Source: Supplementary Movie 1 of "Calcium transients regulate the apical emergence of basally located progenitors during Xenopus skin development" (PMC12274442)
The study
The authors use the embryonic skin of the frog Xenopus laevis. Its outer layer at late neurula stages is made of goblet cells; progenitors from a deeper layer, including those of multiciliated cells, move up between these cells, join the outer layer and enlarge their exposed (apical) surface. The authors ask what role, if any, intracellular calcium has in this process.

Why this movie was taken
It is the first, descriptive look at calcium in untreated skin during the period when progenitors join the surface. The two ventral blastomeres of eight-cell embryos were injected with mRNAs for membrane-GFP (shown in magenta, cell outlines) and GECO-RED, a genetically encoded calcium indicator (shown in green, brighter when calcium rises). Live confocal imaging began around stage 19. Single panel, merged channels; 120 frames, about 30 s apart by the printed clock, from 0 to 3570 s (about 1 h). No scale bar is visible in the frames seen.

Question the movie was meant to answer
Does the calcium signal change over time in the skin at this stage, and if so, in which cells and with what pattern in time and space?

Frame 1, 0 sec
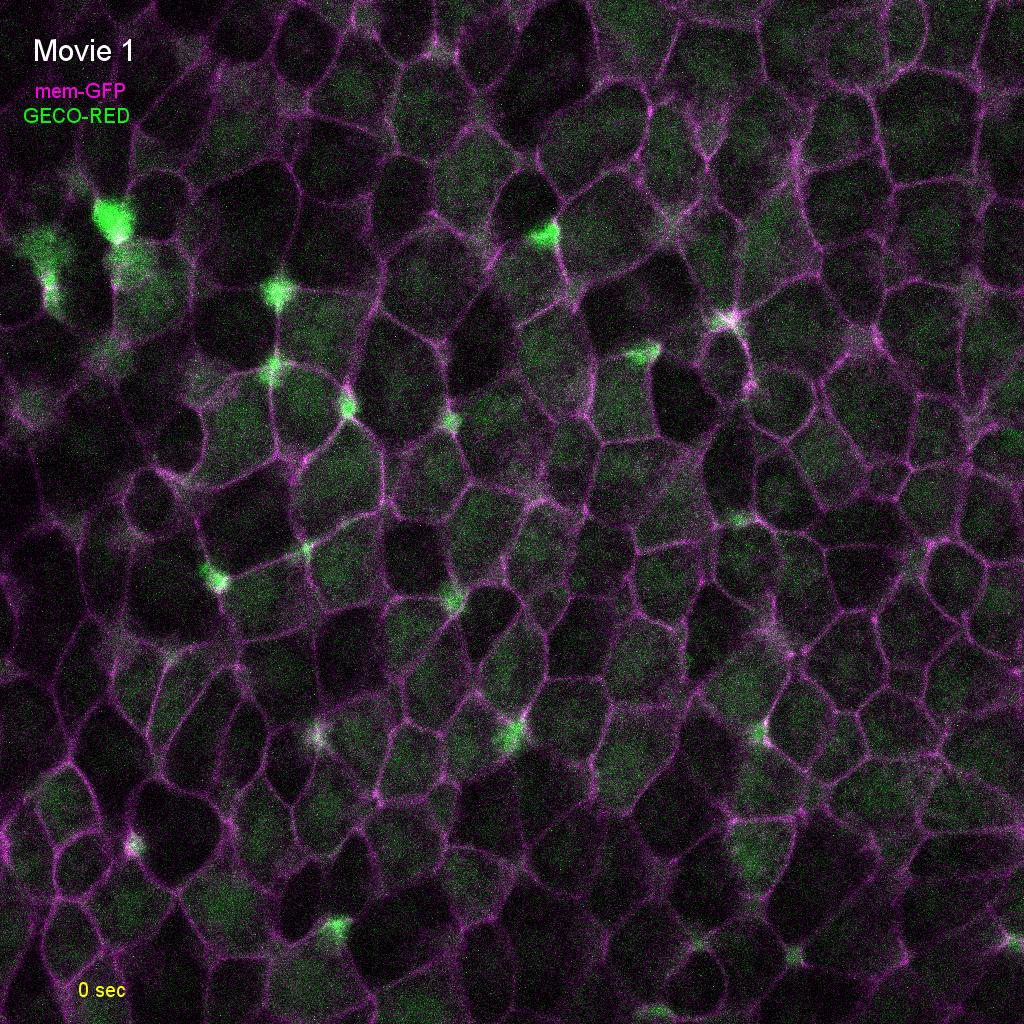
The embryonic skin is a two-layered epithelium: goblet cells seal the surface, while progenitors of multiciliated cells and other types arise beneath. In Xenopus skin, these progenitors climb between goblet cells, usually insert where three or more meet, and then expand an apical surface by remodelling actin and junctions. Calcium could act here because it can regulate actomyosin and adhesion, but whether it does is what the study asks; this movie only looks for calcium changes in untreated tissue.

At the start, membrane-GFP outlines a continuous goblet sheet, with no gaps despite the expected insertion. Goblet cells carry low, uneven GECO-RED signal, and some are nearly dark, which could reflect unequal inheritance of the injected mRNA as much as calcium differences. The strongest signal sits in small, compact profiles wedged at goblet vertices, plus a few larger bodies toward one edge of the tissue. Their position suits progenitors arriving between surface cells, so they probably have raised calcium, though no marker confirms their identity. GECO-RED is an intensity reporter, so high expression or cell thickness could also brighten them, and some vertices are rich in membrane-GFP too. Only changes over time within the same cell can separate calcium dynamics from these static differences.

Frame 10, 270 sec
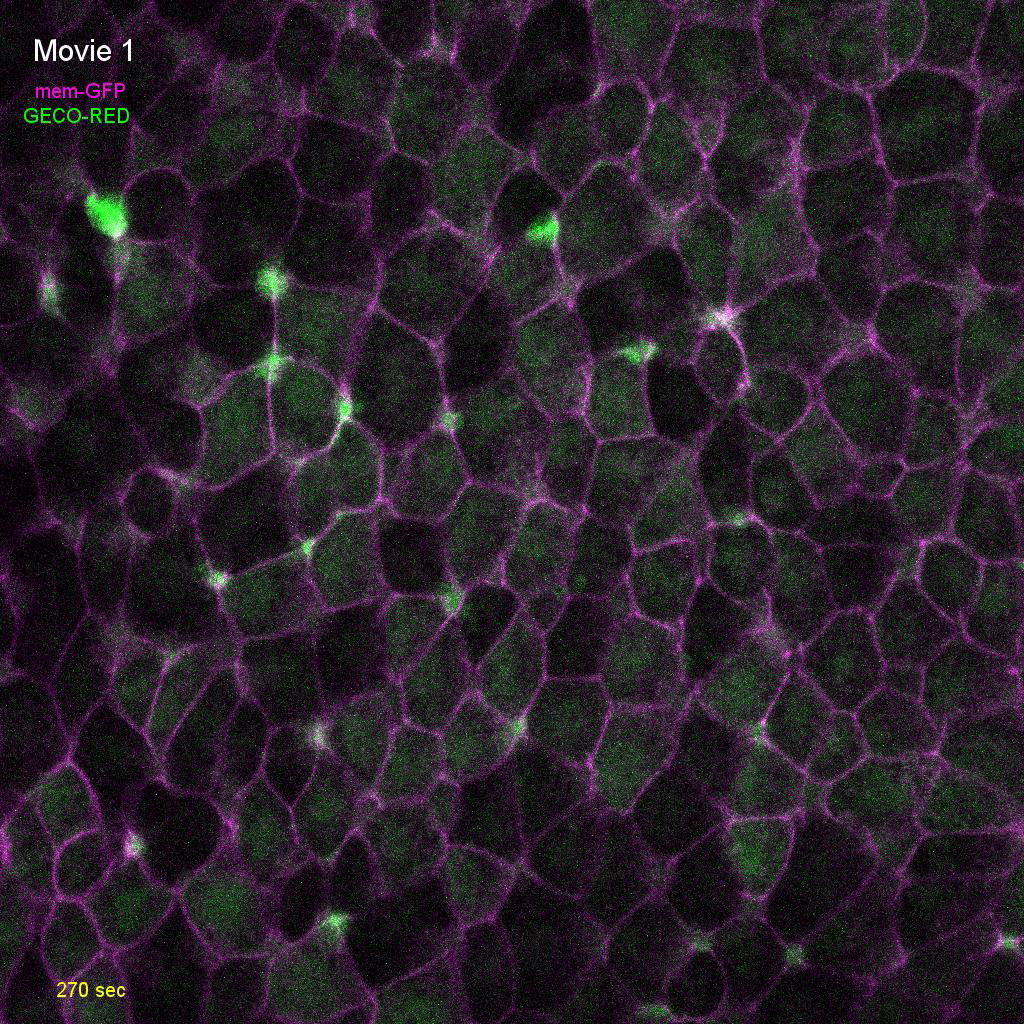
Individual cells at or beneath the goblet junctions are producing brief calcium rises, mostly out of step, but one cluster brightens almost as a group. One vertex cell brightens and its GECO-RED profile broadens by 60 s, fades by 90 s, then stays dimmer than at the start. A diffuse signal near one tissue edge is lost by 30 s, and others flash near the margins at 180 s. Neighbours and membrane outlines stay steady, so expression differences or focus drift cannot easily explain these changes. Rapid release or entry followed by pumping out would fit, but the calcium source is unknown.

Around the brightest compact cell, two adjoining goblet-cell profiles and a patch on its other side roughly double at 30–60 s; a patch beyond the small rounded cell follows, peaking at 120 s. This could be a signal passing a cell or two outward, though deep cells glimpsed beneath the goblet cells could also supply it. Elsewhere goblet cells show no flash, and nothing travels across the sheet.

Several other vertex cells stay bright throughout, so their signal could be sustained calcium or simply more reporter. One large goblet cell is furrowing, with only a faint membrane between its halves, and shows no obvious cell-wide calcium rise.

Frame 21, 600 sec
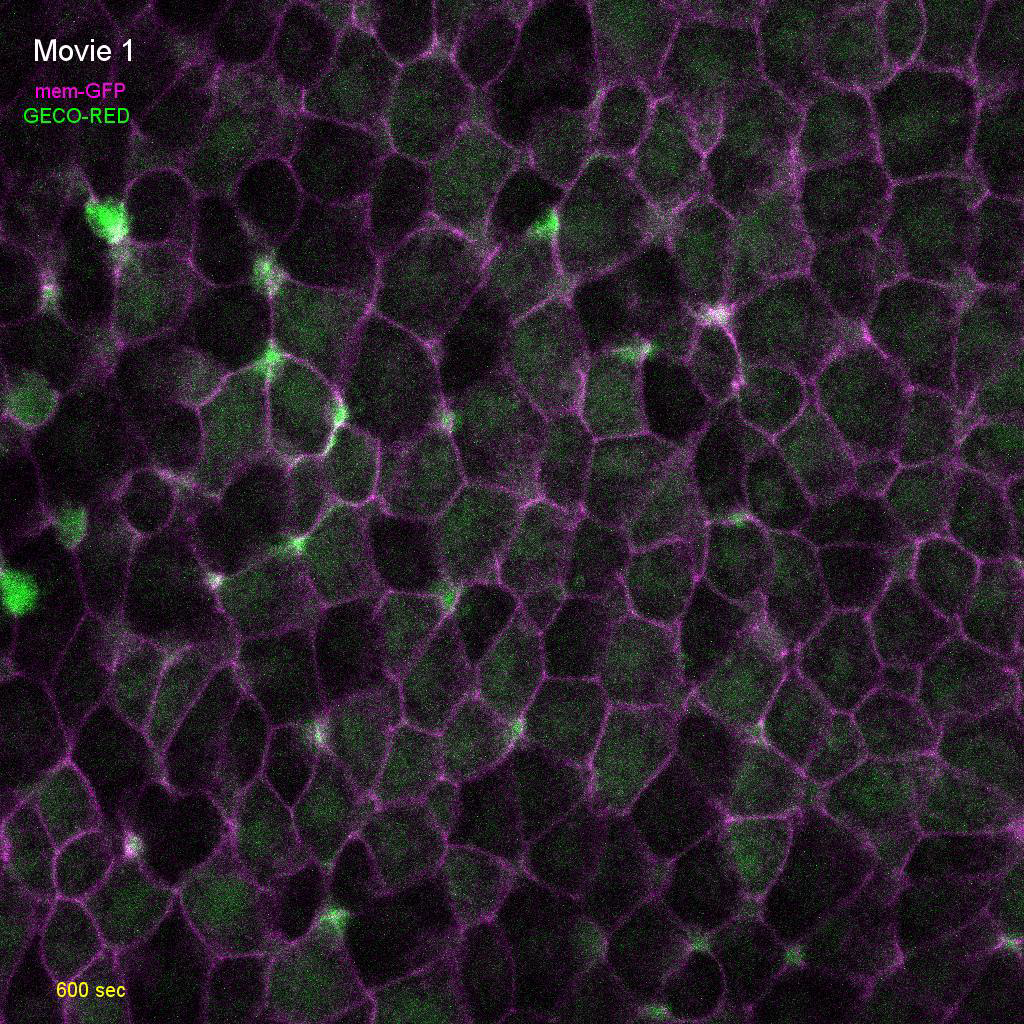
Individual cells keep producing brief, unsynchronised calcium rises, and the clearest ones now seem to come from beneath the goblet sheet. Near one tissue edge, a diffuse GECO-RED signal spreads beside an elongated junctional cell at 390 s, fades by 420 s and is lost by 480 s; the same place was lit at 0 s, so this site fires repeatedly. A rounded cell nearby, already faintly visible, flares at 510–540 s and is dimmer by 600 s, when two others light up. Because its profile was already there, a calcium rise explains the flare better than the cell moving into focus. These profiles are broad and lack crisp membrane borders, so they are probably deep-layer cells, possibly progenitors. The flares cluster along one flank, but goblet cells between them stay dim, so there is no evident wave.

Many vertex cells stay bright, but a few have lost about a quarter of their GECO-RED since the start while the tissue as a whole holds steady, so calcium may be falling slowly in them, or they are shifting in depth. The furrowed goblet cell is now fully partitioned and at least one more divides, without an obvious calcium flash. No vertex cell clearly opens a wider surface.

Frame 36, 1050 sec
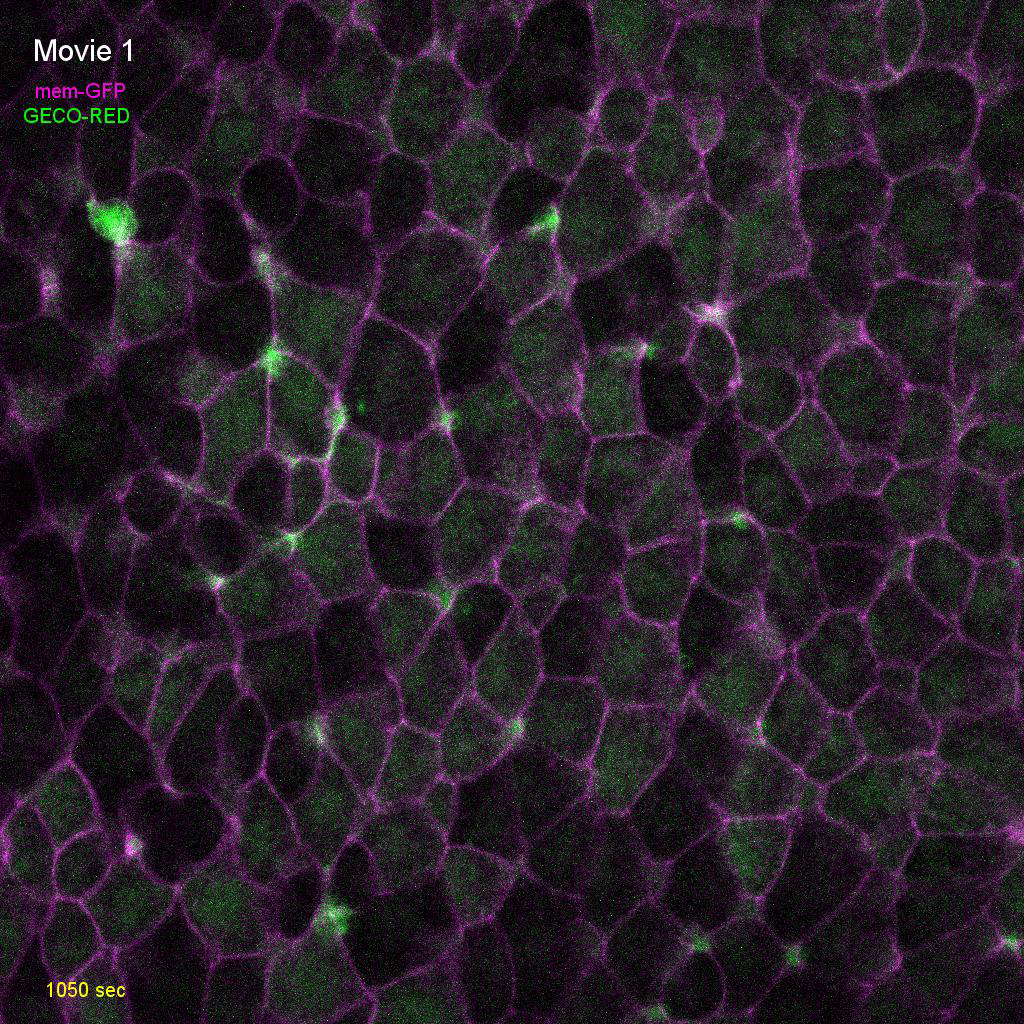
Deep-layer and junctional cells keep signalling independently, and one vertex cell now fires three times. Its GECO-RED spreads beneath a neighbouring goblet cell at 690 s, contracts within 30 s, then spreads again at 840 s and 900 s. Three rises in one place, each over within a frame or two, suggest repetitive calcium release or entry followed by clearance, at irregular intervals. The strongest rise of this period is elsewhere: at 870 s the cell wedged beside a dark goblet cell more than doubles its signal, is mostly back by 900 s and reaches its old level by 930 s.

Of the three rounded cells lit along the flank at 600 s, one dims by 660 s, while the other two stay bright then and are dark by 750 s. Faint membrane-GFP patches remain where at least two of them lay, favouring falling calcium over loss of focus. A large compact cell nearby stays bright throughout, whereas several vertex cells fade over many minutes, so flashes, slow declines and steady signals coexist.

Goblet cells remain steady, without a wave. A dark goblet cell beside the repeatedly flashing one becomes partitioned, probably by division. No vertex cell clearly expands its apical surface, so these rises cannot yet be tied to insertion.

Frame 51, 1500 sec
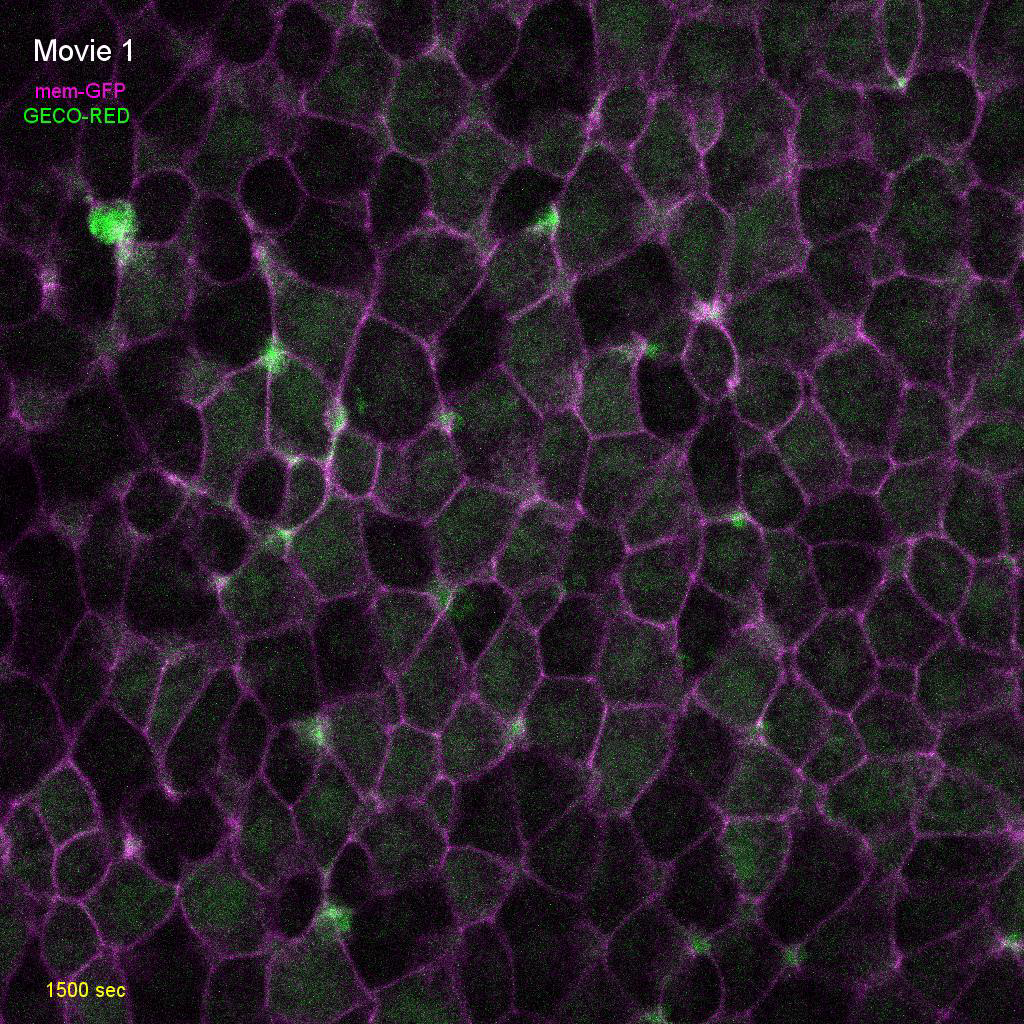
The vertex cell that fired three times fires again: at 1320 s GECO-RED fills a sharply bounded patch beneath the neighbouring goblet junction and is back to its earlier level 30 s later. Its repeats are therefore irregular, with a gap of about seven minutes here. Other single cells signal independently. One patch flashes by a small round goblet cell at 1080 s only, and beneath a central goblet vertex another appears at 1140 s and is gone by 1200 s while the membrane-GFP junction above it stays in place. The diffuse site by the elongated junctional cell near one edge lights again at 1140–1170 s.

Near the opposite flank, a large goblet cell pinches from both sides, probably starting cytokinesis, without a cell-wide calcium rise. A small spot brightens gradually at one end of the furrow, in GECO-RED and membrane-GFP together. This could be a local calcium rise, cytoplasm and membrane gathering at the furrow, or the tip of a progenitor drawn into the indentation.

The large compact cell remains bright after 25 minutes, but about a third of the vertex cells bright at the start have lost 30% or more of their signal, far more than the tissue as a whole, so slow falls in calcium or in depth are under way. No wave appears, and no vertex cell clearly widens its apical surface.

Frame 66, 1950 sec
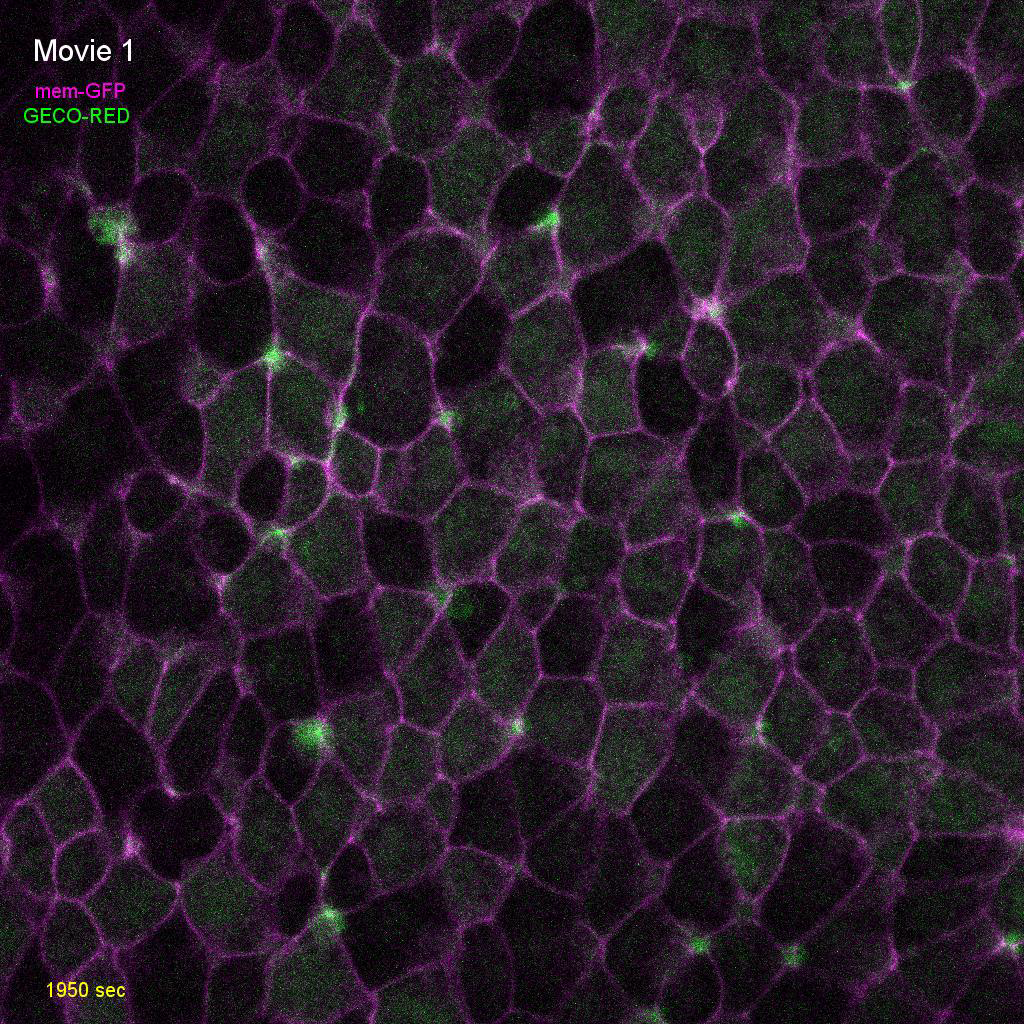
Deep-layer and vertex cells now show calcium changes on at least two timescales. At 1530 s a star-shaped GECO-RED signal spreads beneath a goblet junction that was dark at 1500 s, persists at 1560 s and is gone by 1590 s while the overlying membranes stay put, so this is another brief rise and recovery, close to where a patch flashed at 1080 s. The cell beside the dark goblet cell that flashed at 870 s instead brightens and broadens gradually, continuing a climb that began around 1320 s and reaching about two thirds above its earlier level by 1950 s. That suggests a slow or sustained rise, though more of its body moving into the plane could contribute.

The large compact cell, which had been steady, dims gradually and turns patchy, losing about 60% of its GECO-RED since 1500 s. The whole flank also dims, by roughly 15%, so a small part is optical; falling calcium or the cell sinking away must explain the rest.

A small, weakly signalling profile between goblet cells gains a sharper membrane-GFP outline. It is probably a progenitor nearing the surface, but no clear apical expansion follows. The pinched goblet cell near the opposite flank is now partitioned. Goblet cells stay steady, without a wave.

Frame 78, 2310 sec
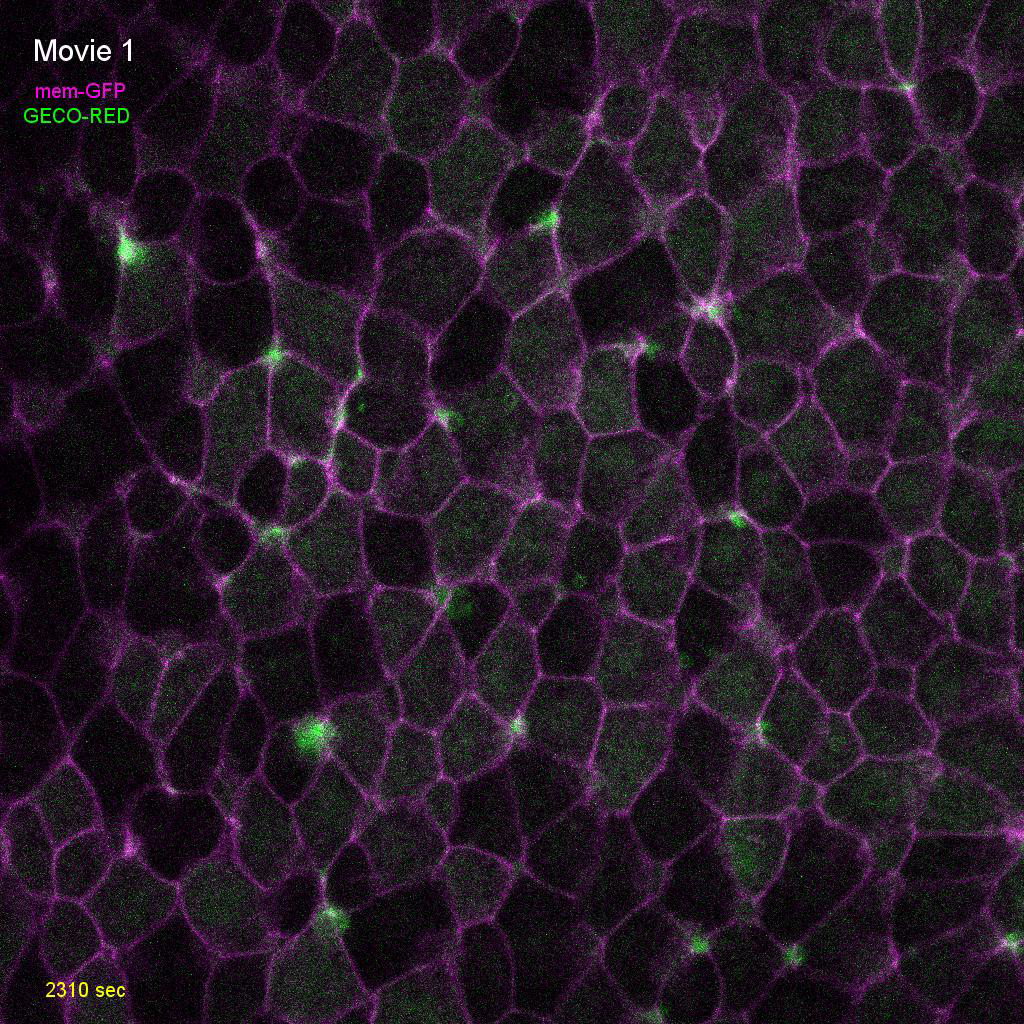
Calcium signalling now shifts between two closely apposed profiles near the flank. The large compact cell keeps dimming and is nearly dark by about 2130 s, while GECO-RED at the membrane-rich vertex beside it strengthens from about 2070 s, spreads slightly under the adjoining goblet cell by 2190 s and remains bright at 2310 s. A faint membrane-GFP patch persists where the compact cell lay, so falling calcium is somewhat likelier than sinking. The vertex rise could be an independent response in a neighbouring progenitor, a signal passed between cells, or one cell's contents shifting toward the junction; the frames cannot separate these.

The vertex cell that had brightened farther along the flank stays bright and broad, supporting a change lasting minutes rather than a flash. A large goblet cell pinches at its waist, probably starting cytokinesis, without a cell-wide calcium rise; a small signal appears only at the indented junction. No progenitor clearly expands its apical surface.

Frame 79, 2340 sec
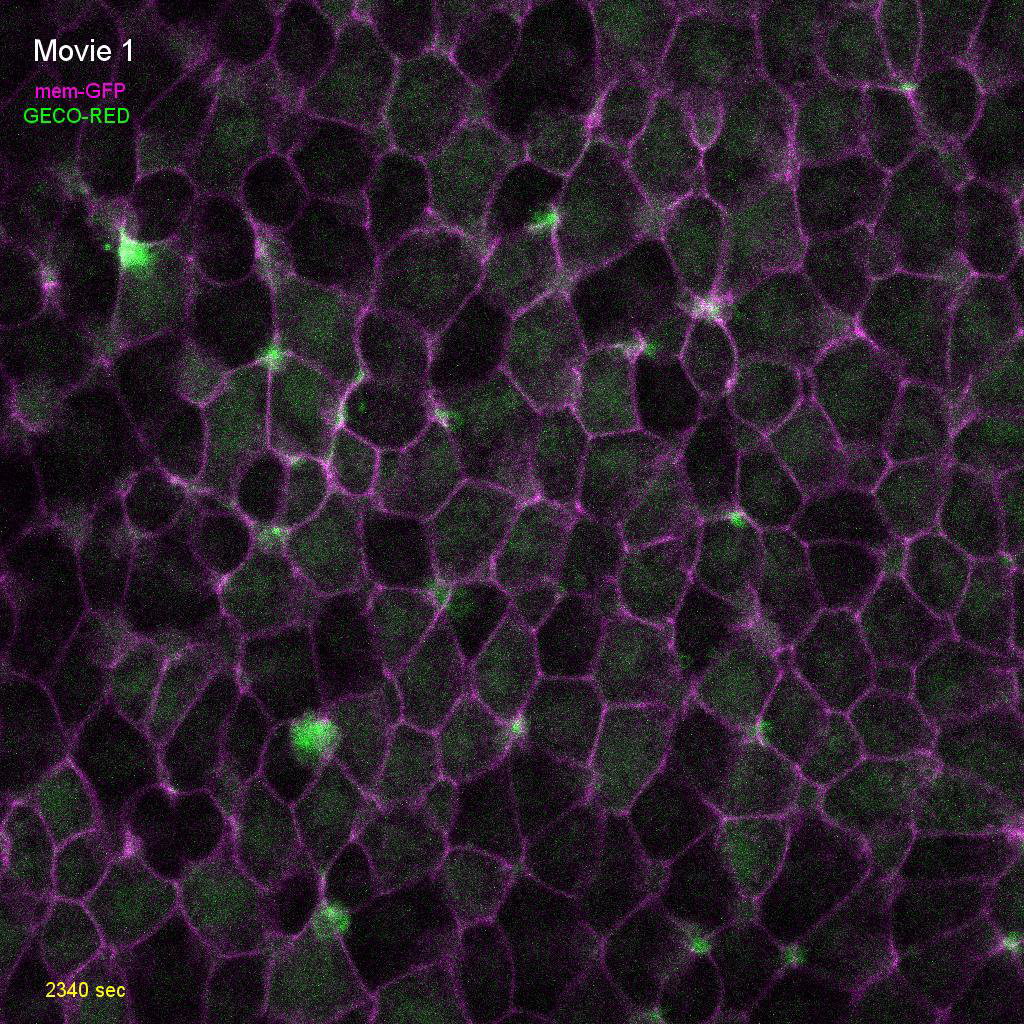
The calcium pattern itself does not visibly change in these 30 s. GECO-RED steps up along the entire flank at once, by about two fifths even in steady goblet cells and dark areas, and membrane-GFP sharpens there too, while the opposite flank hardly alters. A sheet-wide calcium rise would not brighten the membranes, so the plane or illumination has probably recovered on this side after its slow loss.

The brightening of the vertex cell beside the faded compact cell, and of the broad cell farther along, is of similar size and simultaneous, so neither can be counted as a new calcium rise. The step does help with the compact cell: its membrane patch is clear again while its GECO-RED stays at about a third of its 1500 s level, which strengthens the case that its calcium fell rather than that it sank.

The pinching goblet cell is still furrowed, without a complete membrane between its lobes, and shows no cell-wide rise; the small GECO-RED spot stays at the indentation. A dark goblet cell near the same flank keeps the notch it has had since early on, so the notch alone is no sign of division. No wave spreads between cells, and no vertex cell clearly opens a wider apical surface.

